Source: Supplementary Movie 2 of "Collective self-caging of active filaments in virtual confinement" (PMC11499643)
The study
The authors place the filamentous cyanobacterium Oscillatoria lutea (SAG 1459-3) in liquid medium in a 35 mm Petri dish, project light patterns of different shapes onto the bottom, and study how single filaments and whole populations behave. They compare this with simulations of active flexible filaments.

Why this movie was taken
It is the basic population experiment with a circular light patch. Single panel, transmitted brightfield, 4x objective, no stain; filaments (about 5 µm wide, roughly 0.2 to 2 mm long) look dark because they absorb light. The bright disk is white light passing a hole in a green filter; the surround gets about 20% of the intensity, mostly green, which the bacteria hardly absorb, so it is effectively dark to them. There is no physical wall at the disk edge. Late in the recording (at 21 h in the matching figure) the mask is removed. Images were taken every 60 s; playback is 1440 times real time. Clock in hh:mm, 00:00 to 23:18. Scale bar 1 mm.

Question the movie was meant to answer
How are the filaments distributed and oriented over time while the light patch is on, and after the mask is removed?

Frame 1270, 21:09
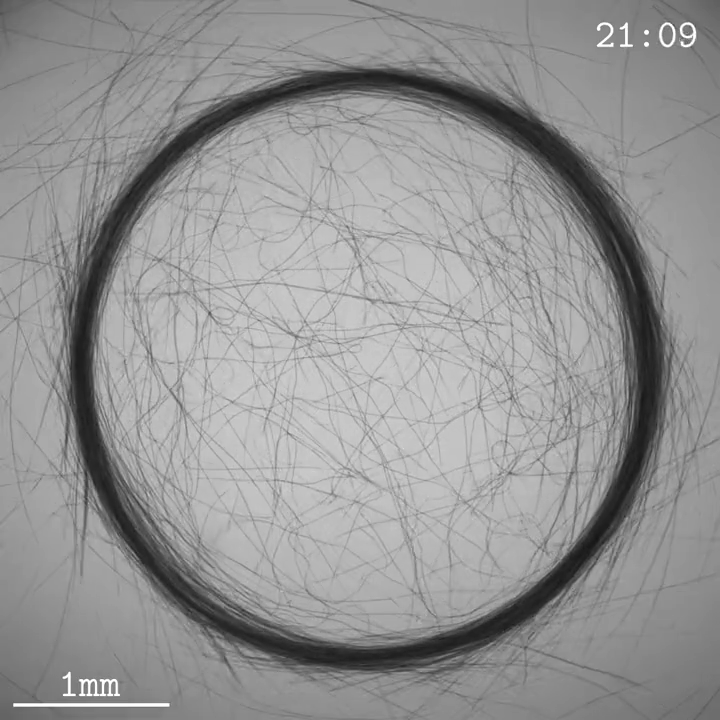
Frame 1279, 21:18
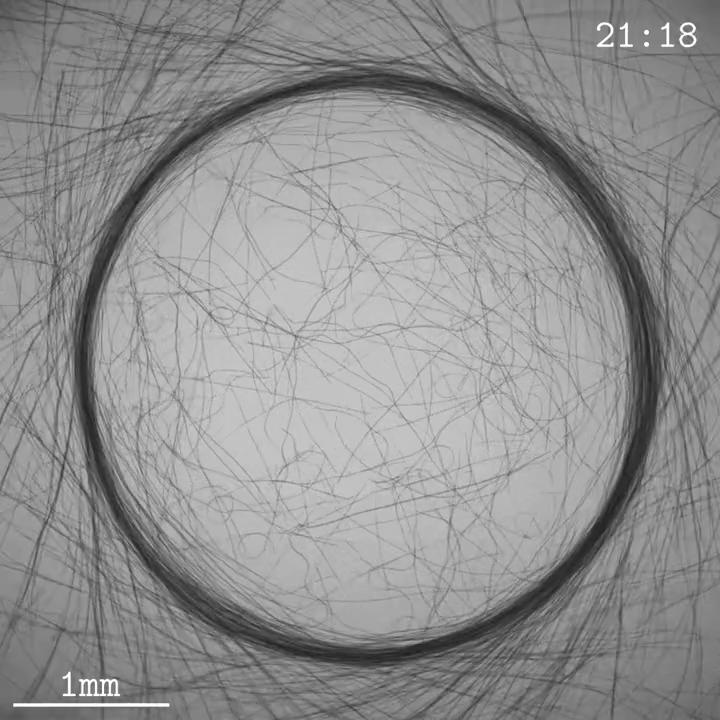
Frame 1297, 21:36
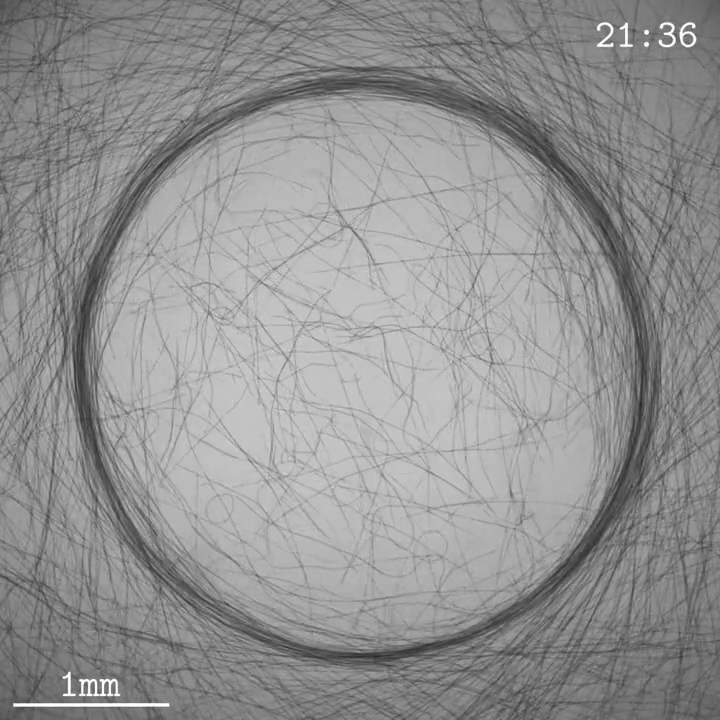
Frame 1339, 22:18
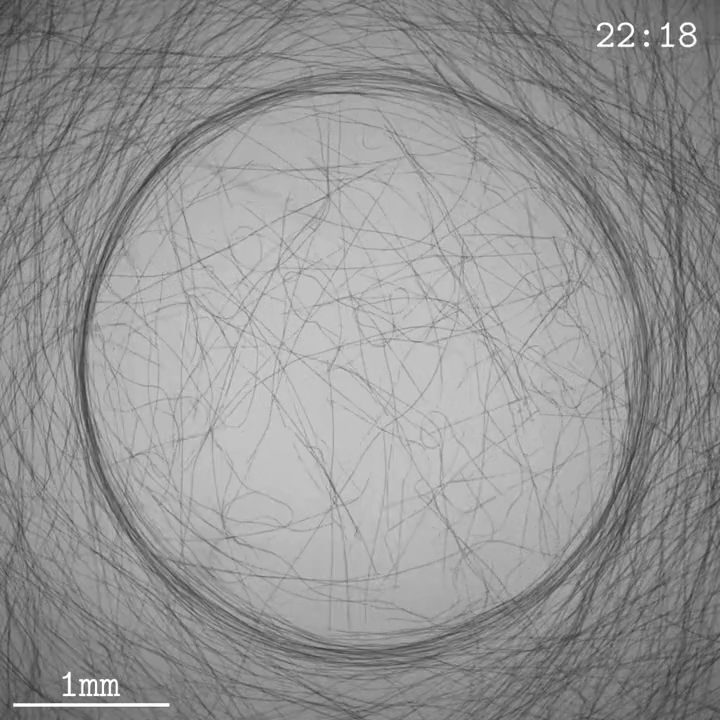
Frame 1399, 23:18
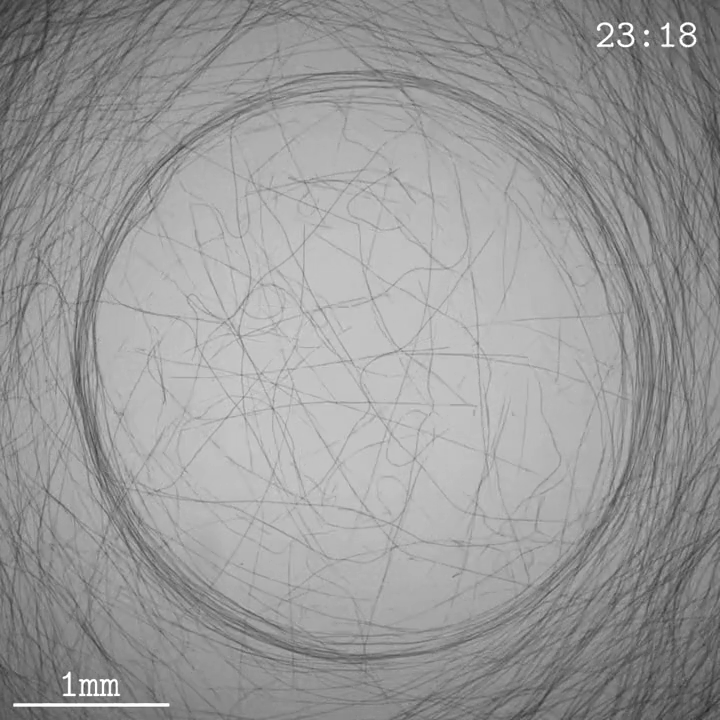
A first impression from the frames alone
The ring keeps a memory of the erased light boundary for at least two hours. Frames: the mask is off by 21:09 and most of the band is lost by about 21:36, yet separate, roughly parallel strands still trace the circle at 22:18, 22:39 and 23:18, by which time they are well spaced. Knowledge: gliding at about 3 µm/s would carry a filament many millimetres in that time. Inference: crowding fits the late strands poorly. Slime tracks laid down over 20 h, shuttling by reversal, or new filaments joining old tracks could keep the circle. This would be a written trail outliving the light cue.

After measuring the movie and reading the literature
Faint filament ring outlasts the removed light edge
Two hours after the light edge that gathered them is removed, a thin, slowly fading ring of gliding cyanobacteria still traces a circle just inside it; the authors already report this leftover and suggest secreted slime as a possible cause, which this movie cannot test.

First, the limits. The trail idea needs slime imaging, fresh filaments on a cleared ring, or tracking of single filaments; none can be done with frames 3 min apart, in which a filament moves about half its length. The one test I could run was whether emptied strand paths are refilled. In the ring they refill slightly more than rotated paths (0.109 against 0.093 per frame), but the ratio outside is the same and there lies within its null. That does not support a trail special to the ring.

The observation itself is real, for one ring and one release. At the end, 129 min after the mask came off, 12 of 12 sectors are tangentially aligned and 12 of 12 are darker than both flanks. Absorption in the ring zone falls from 0.94 to 0.31 in an hour and 0.20 after two, still dropping. Compared with the whole outside field, only 3% of the excess is left; against near flanks a narrower band keeps about 0.1. Tangential order is 0.885, from 0.95 at release, while an off-centre control circle gives 0.04. The arcs lie about 0.1 mm inside the light edge, at the former density ridge.

Most of the strand pattern changes: its correlation falls from 0.84 after 3 min to 0.31 after 15. A weak memory of position remains, clear of the null in 9 of 12 sectors at 45 min but in only 6 of 12 at 60, and fading at 90 min with fine filters. Some pixels stay dark through most late frames, more often in the ring (3.0%) than outside (0.5%), and the ring fluctuates less. So slow or immotile filaments may form a minority, and residents that reverse in place explain the memory as well as trails do. The cause is untested.

The slime-free simulation loses its ring completely, but its clock is not matched to the experiment and it lacks the layered entanglement seen in Fig. 3a. It hints at a missing ingredient without naming it.

The source paper already has this. Its text reports 'a faint structure of residues that eventually also dissolve', shown at 23 h in Fig. 1d. In the peer review file a shifted-mask experiment keeps a residue for about 20 h, 'possibly related to the secretion of polysaccharides'. Fig. S8 shows release of two polygons but only just afterwards; Figs 5 and S5 are before release. Track-following is known in this species and slime backtracking in Lyngbya. What remains new is a set of decay and path-memory numbers from a single ring.

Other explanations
(1) Slow escape of curved or entangled residents, no trail: for - 3-5-layer entangled ring (Fig. 3a), continuous decay, path-following bodies with curvature correlation time about 470 s in this species (PMC11578882), emptied-path refill no stronger than outside, temporal variation lower in the ring (CV 0.43 against 0.55 outside); against - 129 min is about 20 body lengths at 3 um/s (inference) and the model ring is lost. It is a version of the general account above; alone about 0.4. (2) Slime-guided residents or newcomers: for - Fig. R5 residue and authors' suggestion; Lyngbya backtracks on slime traces; against - a check refill test not ring-specific. About 0.25. (3) Immotile or very slow filaments: for - 3.0% of ring pixels dark in >=80% of late frames (0.5% outside, 0.2% inside) and 12.5% in >=60% (4.2%, 0.7%), though the ring is also the densest region; against - correlation drops to 0.31 in 15 min. Main cause about 0.1; a minority is not excluded. (4) The surrounding tangential crowd re-feeds the arcs: for - outer order rises to about 0.7; against - outside strand pattern has no memory beyond 30 min. About 0.2, may add to (1). (5) Optical leftover: against - strands resolve and change, lie off the mask edge, brightness stable. About 0.02. Rivals can overlap.

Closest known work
Nearest: PMC11499643 (source; opened with figures and peer review): same residue in the same movie, and the slime suggestion for a sister experiment. Left as new: only decay and path-memory numbers, n = 1 ring. PMC11578882 (opened, passages): same species, bodies follow the head's track, bundles act as paths used in both directions; no light edge. PMC12956854 (opened, passages): Lyngbya backtracks along slime traces after reversal and may leave them; agar, no erased light cue. PMC4206854 (opened, passages): reticulate patterns with cohesion by sticky slime in the model. PMC4284469 (opened, passages): Phormidium bundles and spirals of constantly moving filaments. PMC3138769 (opened, passages): light traps and cyanographs; no memory after light-off in the passages read.

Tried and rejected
Exponential-plus-constant fit as proof of a plateau (tau 26 min): rejected, the tail still falls. Kymographs along ridges to see filament ends pass: too coarse at 3 min, about half a body length per step. Broad radial filter (16 px): rotated null rises to about 0.09 and the measure mixes in ring shape; finer filters used. Refill of emptied paths as proof of trails: not ring-specific. Earlier wish to say that individuals turn over in 15 min: dropped, pattern change is not individual turnover.

